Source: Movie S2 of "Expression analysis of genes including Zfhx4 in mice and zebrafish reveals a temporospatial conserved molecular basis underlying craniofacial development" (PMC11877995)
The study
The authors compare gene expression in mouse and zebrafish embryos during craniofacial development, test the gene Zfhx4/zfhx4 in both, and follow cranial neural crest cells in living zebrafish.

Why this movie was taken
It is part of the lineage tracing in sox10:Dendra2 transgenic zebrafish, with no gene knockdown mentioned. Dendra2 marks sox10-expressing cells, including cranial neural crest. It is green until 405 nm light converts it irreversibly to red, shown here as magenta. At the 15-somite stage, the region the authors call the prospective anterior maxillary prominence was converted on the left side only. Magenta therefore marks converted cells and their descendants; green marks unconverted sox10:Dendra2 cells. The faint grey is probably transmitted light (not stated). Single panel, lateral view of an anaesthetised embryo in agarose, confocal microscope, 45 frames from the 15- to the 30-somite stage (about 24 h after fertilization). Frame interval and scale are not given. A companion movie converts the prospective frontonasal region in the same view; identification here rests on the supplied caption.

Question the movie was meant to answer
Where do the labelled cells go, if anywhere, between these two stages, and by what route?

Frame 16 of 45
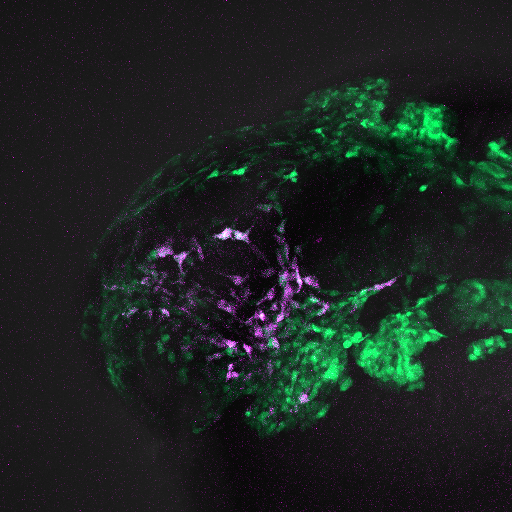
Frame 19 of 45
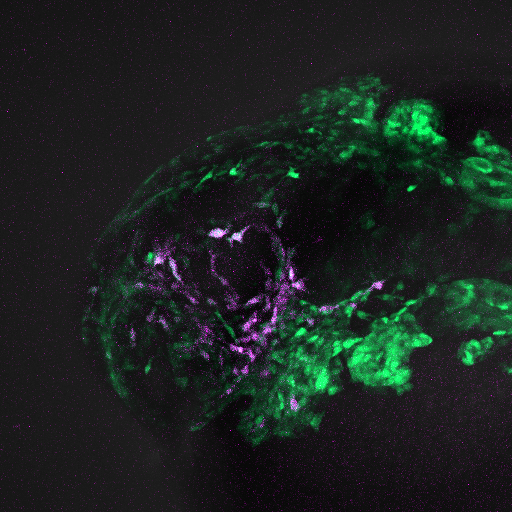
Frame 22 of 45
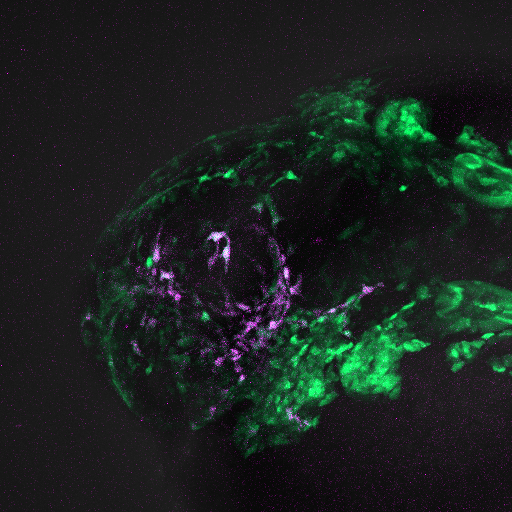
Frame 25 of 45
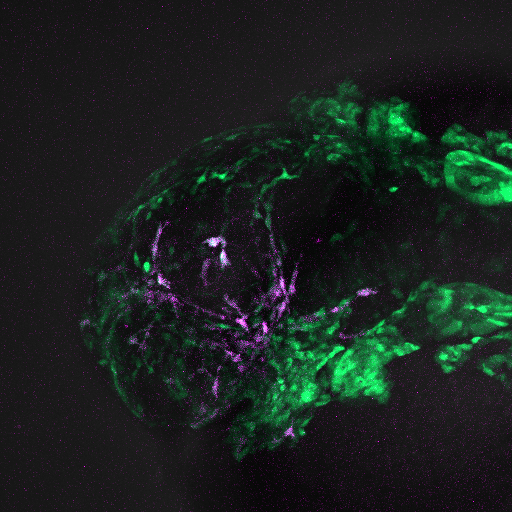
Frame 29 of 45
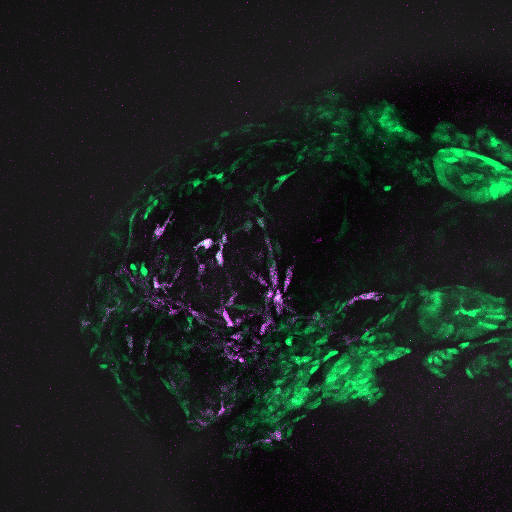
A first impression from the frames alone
Very bright, small, round unconverted bodies build up from about one to about six. Seen: one compact, intense body with no converted signal appears beside tagged crest around frames 16-18. It is two by about frames 26-28 and a tight clump of roughly five or six by frames 36-40. One or two similar bodies sit on the other side from about frame 36. They stay brighter and rounder than neighbouring crest, most of which is dimming, and they keep their place. Known: sox10 reporters stay on or rise in some neural, glial and pigment lineages, and a sox10-reporter-positive olfactory neuron lineage of disputed origin has been described. Inference: a few founders may divide locally while strongly expressing sox10, or a phagocyte may be collecting Dendra2 from dying crest. The lack of converted signal argues that they do not come mainly from the tagged cells beside them.

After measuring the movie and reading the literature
Paired nose-region cells switch on a crest reporter
In the three zebrafish embryos filmed between about 17 and 24 hours of age, a few cells on each side of the front of the head light up one after another with a neural-crest reporter; they are most likely young smell-organ neurons, which this kind of reporter is already known to label, although no marker in the movies proves that identity.

What cannot be tested comes first: the movies carry no neuronal or nuclear marker and hide depth, so the identity and origin of these cells are inferred.

The observation itself is real. As the embryo goes from 15 to 30 somites, a small group of round, intensely green cells assembles at the front of the head, dorsal and medial to the left eye. Nothing is there at frames 1-10; one body appears at frame 16, a second by 24-26, and five or six by 36-44, with area growing from 33 to about 280 pixels. Each is about 7-10 um, the size of a cell. Red in the bodies stays near background, while tagged neighbours read 118-155.

Paired groups form in all 6 sides of the 3 embryos filmed, so chance debris is very unlikely. The growth curve is less uniform: the S3 and opposite-side areas peak and then fall, and those boxes also contain ordinary crest. The opposite group begins near frame 22-24, not 36, and the bodies drift.

How the number rises is partly resolved. In the main left group, 3 of 3 tracked newcomers begin as separate, dim cells that brighten and join. That favours serial switching-on. But one right-side body doubles late, and several S1 bodies appear about 5 pixels from bright ones, so division is not excluded.

The best fit is young olfactory neurons. Stable sox10:GFP lines label olfactory neurons by 24 hpf, and the placodes condense in this window from drop-shaped cells without needing division or death. In Fig 6, one control image shows a clump of round EGFP cells in front of the eye, and one morphant image keeps a similar clump despite losing much head crest. That these are the movie cells is inference. Forebrain neurons remain a serious rival because the groups look medial.

Absence of red needs care. A cell lacking Dendra2 at 15 somites cannot be converted, whatever its origin. Main-movie bodies are essentially red-free; most S1 bodies are too, but a few beside the tagged band read 28-48, and S3 was judged by eye. This leans towards the preplacodal origin reported by Aguillon and colleagues rather than crest ingression from about 24 hpf, but weakly.

The authors' passages that I found discuss only converted cells. A reproducible observation with an ordinary explanation; what is left is stepwise onset near 19 hpf, if frames are evenly spaced.

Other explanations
1. Early forebrain neurons (telencephalic or dorsal diencephalic), about 20%. For: medial, paired; brain neurons labelled in sox10 transients and at 48 hpf in stable lines; scattered round cells dorsal to the clump in Fig 6D. Against: brain scored '-' at 24 hpf there; the Dendra2 line may differ.
2. Crest-derived olfactory neurons (Saxena), about 12%. For: sox10:eGFP rise and teardrop shape described there; some S1 bodies carry R 28-48. Against: ingression there begins about 24 hpf, against about 19 hpf here if frames are even; main-movie bodies carry almost no red. Conversions were regional and incomplete.
3. Pigment precursors or other, about 5%.
4. Phagocyte or dying crest, about 3%. Against: 6 of 6 sides, cell-sized, persistent. No mpeg1 or death marker.
MECHANISM (separate from identity): local division as the main source, about 20%. Against: 3 of 3 tracked newcomers start separate and dim. For or unresolved: a main-right body becomes two at f40-42; in S1 new peaks appear about 5 px from bright ones (upper f22-26 and f42-45, lower f26-30). Without nuclei these could be divisions.

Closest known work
Nearest: PMC2601039 (opened): stable sox10:GFP lines label olfactory neurons by 24 hpf; same reporter class and stage, no time-lapse of onset, no photoconversion. PMC5749950 (opened): backtracks 41 sox10:eGFP+ olfactory cells from 36 to 12 hpf to preplacodal ectoderm and calls the expression ectopic; agrees with, but is not proved by, these movies. PMC3601810 (opened): sox10:eGFP cells brighten, become teardrop-shaped and enter the olfactory epithelium from about 24 hpf, claimed crest-derived; differs in timing and conversion result. PMC5561127 (opened): placode coalescence in ngn1:gfp, same window, shapes and pairing, other reporter. PMC8184803 (opened): sox10 minimal promoter active in CNS. PMC4240535 (Harden 2012): tried, unavailable. Left as new: only the stepwise onset before 24 hpf in bodies largely free of converted Dendra2.

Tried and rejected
First fixed crop sat too low and was redone. Transmitted-light averaging did not resolve the placode/telencephalon boundary. Automatic counts merge touching, near-saturated bodies, so area and by-eye counts are also given. Not done: numeric red in S3, local background in S1, head-motion correction, division tracking in S1/S3. Brightness plateaus not interpreted.

